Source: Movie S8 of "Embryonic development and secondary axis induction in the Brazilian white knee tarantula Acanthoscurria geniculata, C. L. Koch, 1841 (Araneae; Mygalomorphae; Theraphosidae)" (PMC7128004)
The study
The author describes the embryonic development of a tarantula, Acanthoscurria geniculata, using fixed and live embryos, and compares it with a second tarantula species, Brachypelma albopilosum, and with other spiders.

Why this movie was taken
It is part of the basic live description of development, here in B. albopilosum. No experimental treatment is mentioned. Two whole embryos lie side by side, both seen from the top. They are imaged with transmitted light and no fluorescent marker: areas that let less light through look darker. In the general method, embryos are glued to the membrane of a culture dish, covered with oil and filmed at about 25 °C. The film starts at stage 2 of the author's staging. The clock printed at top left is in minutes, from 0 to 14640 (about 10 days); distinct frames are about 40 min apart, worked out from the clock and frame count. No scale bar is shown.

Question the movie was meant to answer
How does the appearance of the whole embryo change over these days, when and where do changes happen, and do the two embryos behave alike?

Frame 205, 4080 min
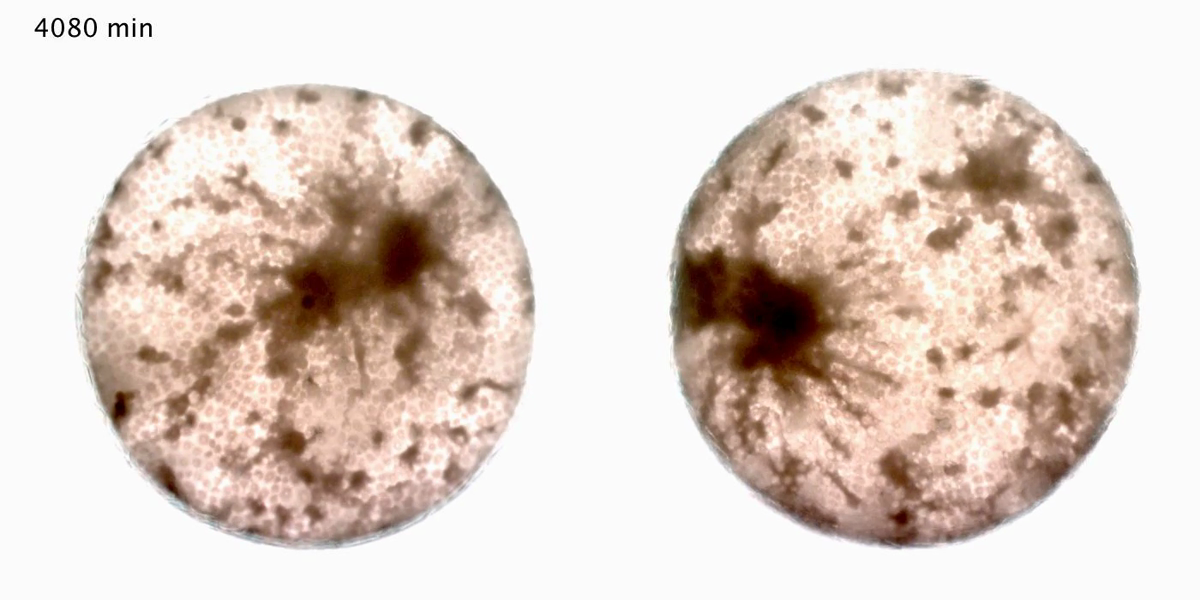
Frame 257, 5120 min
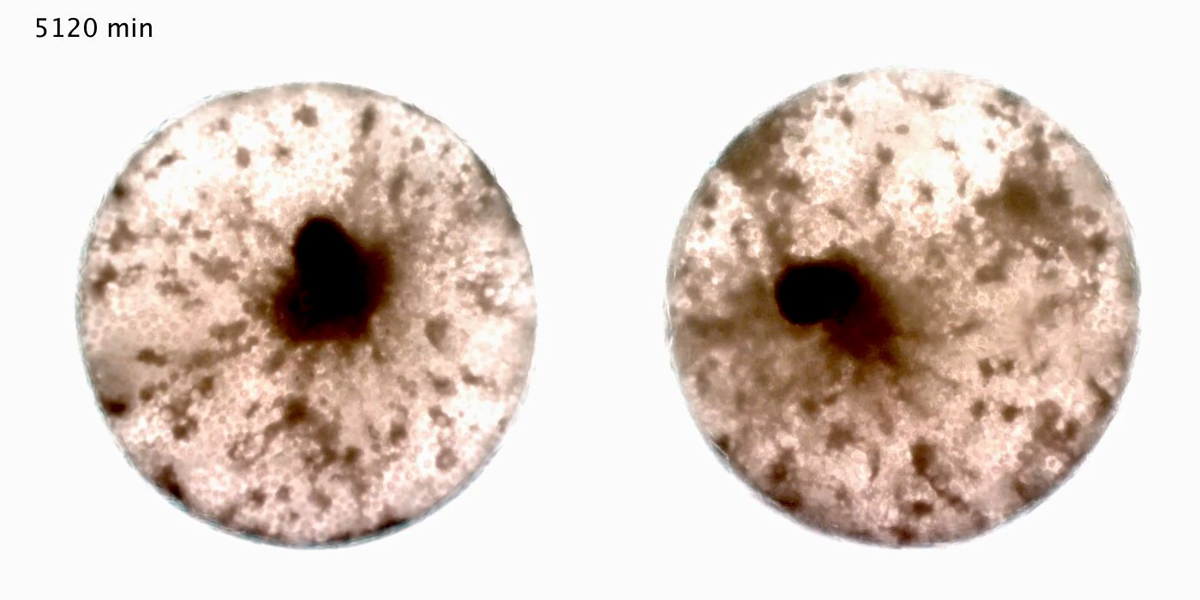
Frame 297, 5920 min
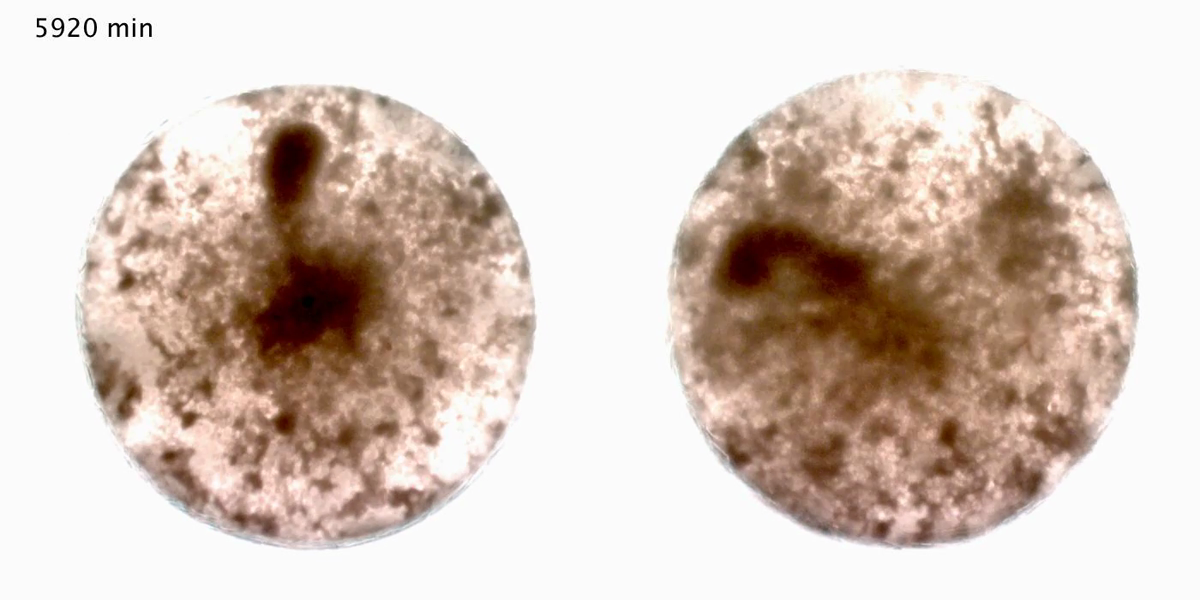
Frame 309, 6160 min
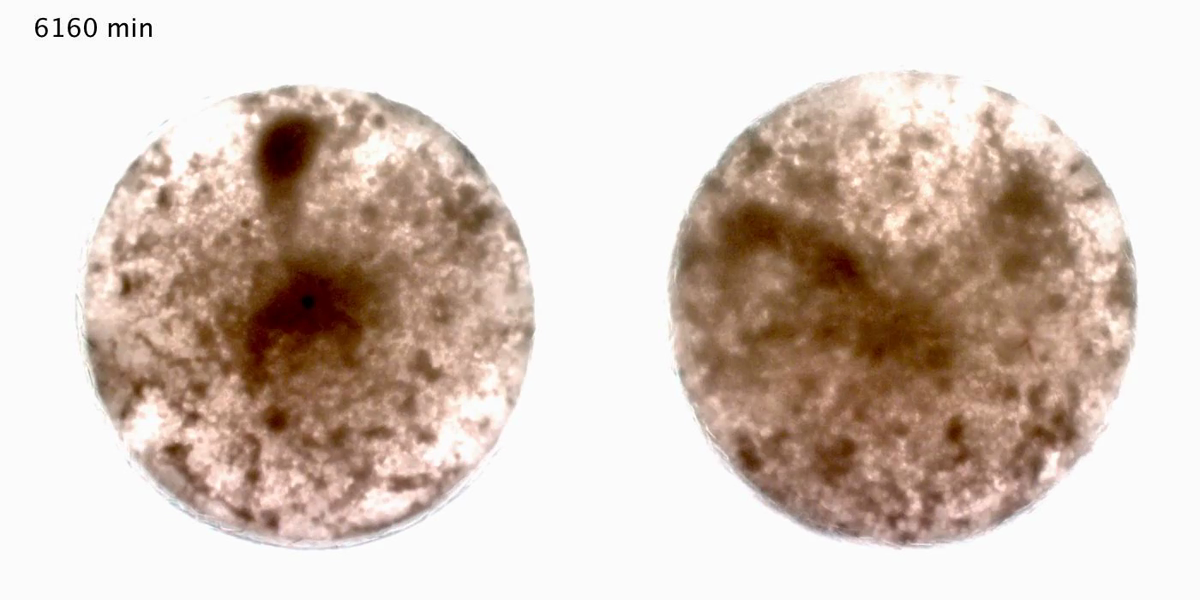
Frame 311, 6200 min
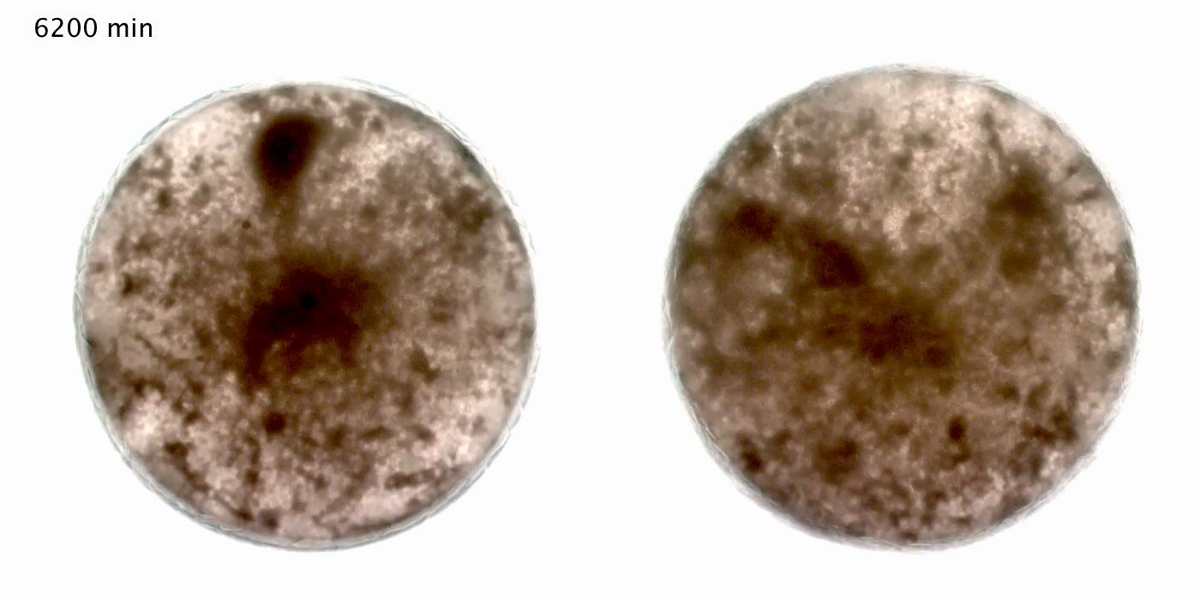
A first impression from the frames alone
A second dense centre persists and is not simply lost. Seen: a diffuse, ragged aggregate present by 3360-3760 min never compacts like the main thickening and never sends out a cumulus-like body. A dark patch in about the same region is still visible at 6160-6240 and, shifted, at 7120-7520 min, after the main centre has largely broken up. This modifies my earlier note that it fades. At 6160-6240 min the paling sector lies between this aggregate and the fading cumulus. Inference: it could be a second, incompetent or suppressed gathering centre, or yolk-rich cells held at the disc edge. Known: spider cumulus cells are axis-organizing, so a second centre that stays inactive would be informative about how one axis is selected.

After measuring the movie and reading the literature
Dark patch is a shrunken surface field
In one tarantula embryo, a dark patch that lasts for days forms where a large, pale surface compartment shrinks before gastrulation, and it shows no sign of acting as a second body-organising centre.

What cannot be tested comes first. This embryo has no stain, section, marker or ablation, so the patch's cell content, cause and signalling are unknown. The claims below concern one patch in one of two embryos.

The patch far from the main thickening is real and persists. It tracks as one object from about 2400 to 8400 min, drifting with the tissue and fading into the germ band. Its contrast levels off near 1, against 3.0-3.4 for the main centre. Its apparent strengthening at 6200 min and fading after 7700 min coincide with imaging steps.

Its origin argues against an organising centre. From the first frame the site holds an oversized compartment with bright vacuoles, which shrinks and darkens between about 2360 and 2920 min. Backtracked, the patch covered 1.92 times its later area, more than any of 100 control sites, and was not dark before. Inflow exceeded all 60 controls in 3 of 3 windows at 2160-2640 min. Over 3360-4800 min, as the main centre gathers and compacts, it did so in 1 of 7 windows and was ordinary or low in 6. The same measures detect the main gathering strongly. No moving body leaves the patch, and a single pair of limb rows forms, unlike the twins produced by a grafted cumulus in Figs 8 and 10.

Several measurements limit this. Only 6 of 37 clumps in S8 contracted more than 95% of controls, and the largest clump in embryo 2 did not contract, so I do not extend the explanation to S8 clumps in general. The 3840-min excess may be some late gathering. Area ratios alone cannot tell a shrinking compartment from cells moving together; the close-ups carry that point.

In A. geniculata Movie S1, 9 of 25 opaque patches contracted more than 95% of controls and 20 of 25 more than the control median. Similar patches persist, by eye, in S1, S7 and S9. S4 ends too early.

The source paper already gives the general explanation: some fields lack energids, contraction of fields makes big white patches across the stage 3 blastoderm, and fields are often damaged by handling (Fig. 2d,e). White in reflected light appears dark in transmitted light. Scattered fascin clusters in Fig. 4 keep a cell-based rival alive at about 12%.

I conclude that the observation is right and the organiser reading is not supported. Contraction of one field is seen; why that field was abnormal is inferred. Nuclear and fascin staining of an embryo with such a patch would decide what it contains.

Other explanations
1. Second, suppressed gathering centre (about 4%). For: one of the larger secondary clumps; one inflow excess at 3840 min. Against: forms about a day before the main gathering, ordinary or low inflow in 6 of 7 later windows, no radial streaming, no moving body, no second axis.
2. Gathering of yolk-rich or gastrulating cells (about 12%). For: Fig. 4c' shows fascin-positive clusters across the A. geniculata disc at stage 5; some pale stage 3 cells later migrate; area ratio alone does not exclude cells moving together. Against: the patch is present by 2400-2880 min, before gastrulation, on the site of one visible field.
3. Different clumps mistaken for one (about 1%). Against: step-by-step tracking and close-ups.
4. Display or focus artefact (about 1% for existence); it does explain part of the contrast changes at frames 311 and 387.

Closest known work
Nearest: PMC7128004 (opened), which describes cortical fields contracting into opaque patches in its general text and shows it for A. geniculata. Left as new: only the four-day track of one patch in one B. albopilosum embryo, and the counts of contraction.
PMC7128006 (opened; searched for spontaneous second cumuli, no match; abstract): experimental axis duplication. Here no second axis forms.
PMC3141654 (opened, passages): C. salei stage 4 nuclei in irregular patches around the primary thickening; not traced to a contracted field.
PMC4982120 (opened, passages): Parasteatoda germ disc forms by condensation, not single-cell migration; whole-disc scale.
PMC4618530 (abstract only): internalisation at extra sites in other spiders; nearest support for rival 2.

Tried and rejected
- 'Late patch is a different clump': rejected by tracking.
- 'Strengthens after the main centre breaks up': the jump coincides with the global brightness step at frame 311.
- 'Sustained late recruitment': ordinary or low inflow in 6 of 7 windows, one excess.
- 'Unique size': embryo 1 has a similar clump.
- 'All S8 clumps are contracted fields': not supported, 6 of 37 strongly contracted.
- Limits: flow follows surface texture, not nuclei, and is unreliable near the rim. In S1, bright patches near the upper part of the field give ratios of 0.2, likely tracking errors; I kept them in the counts.

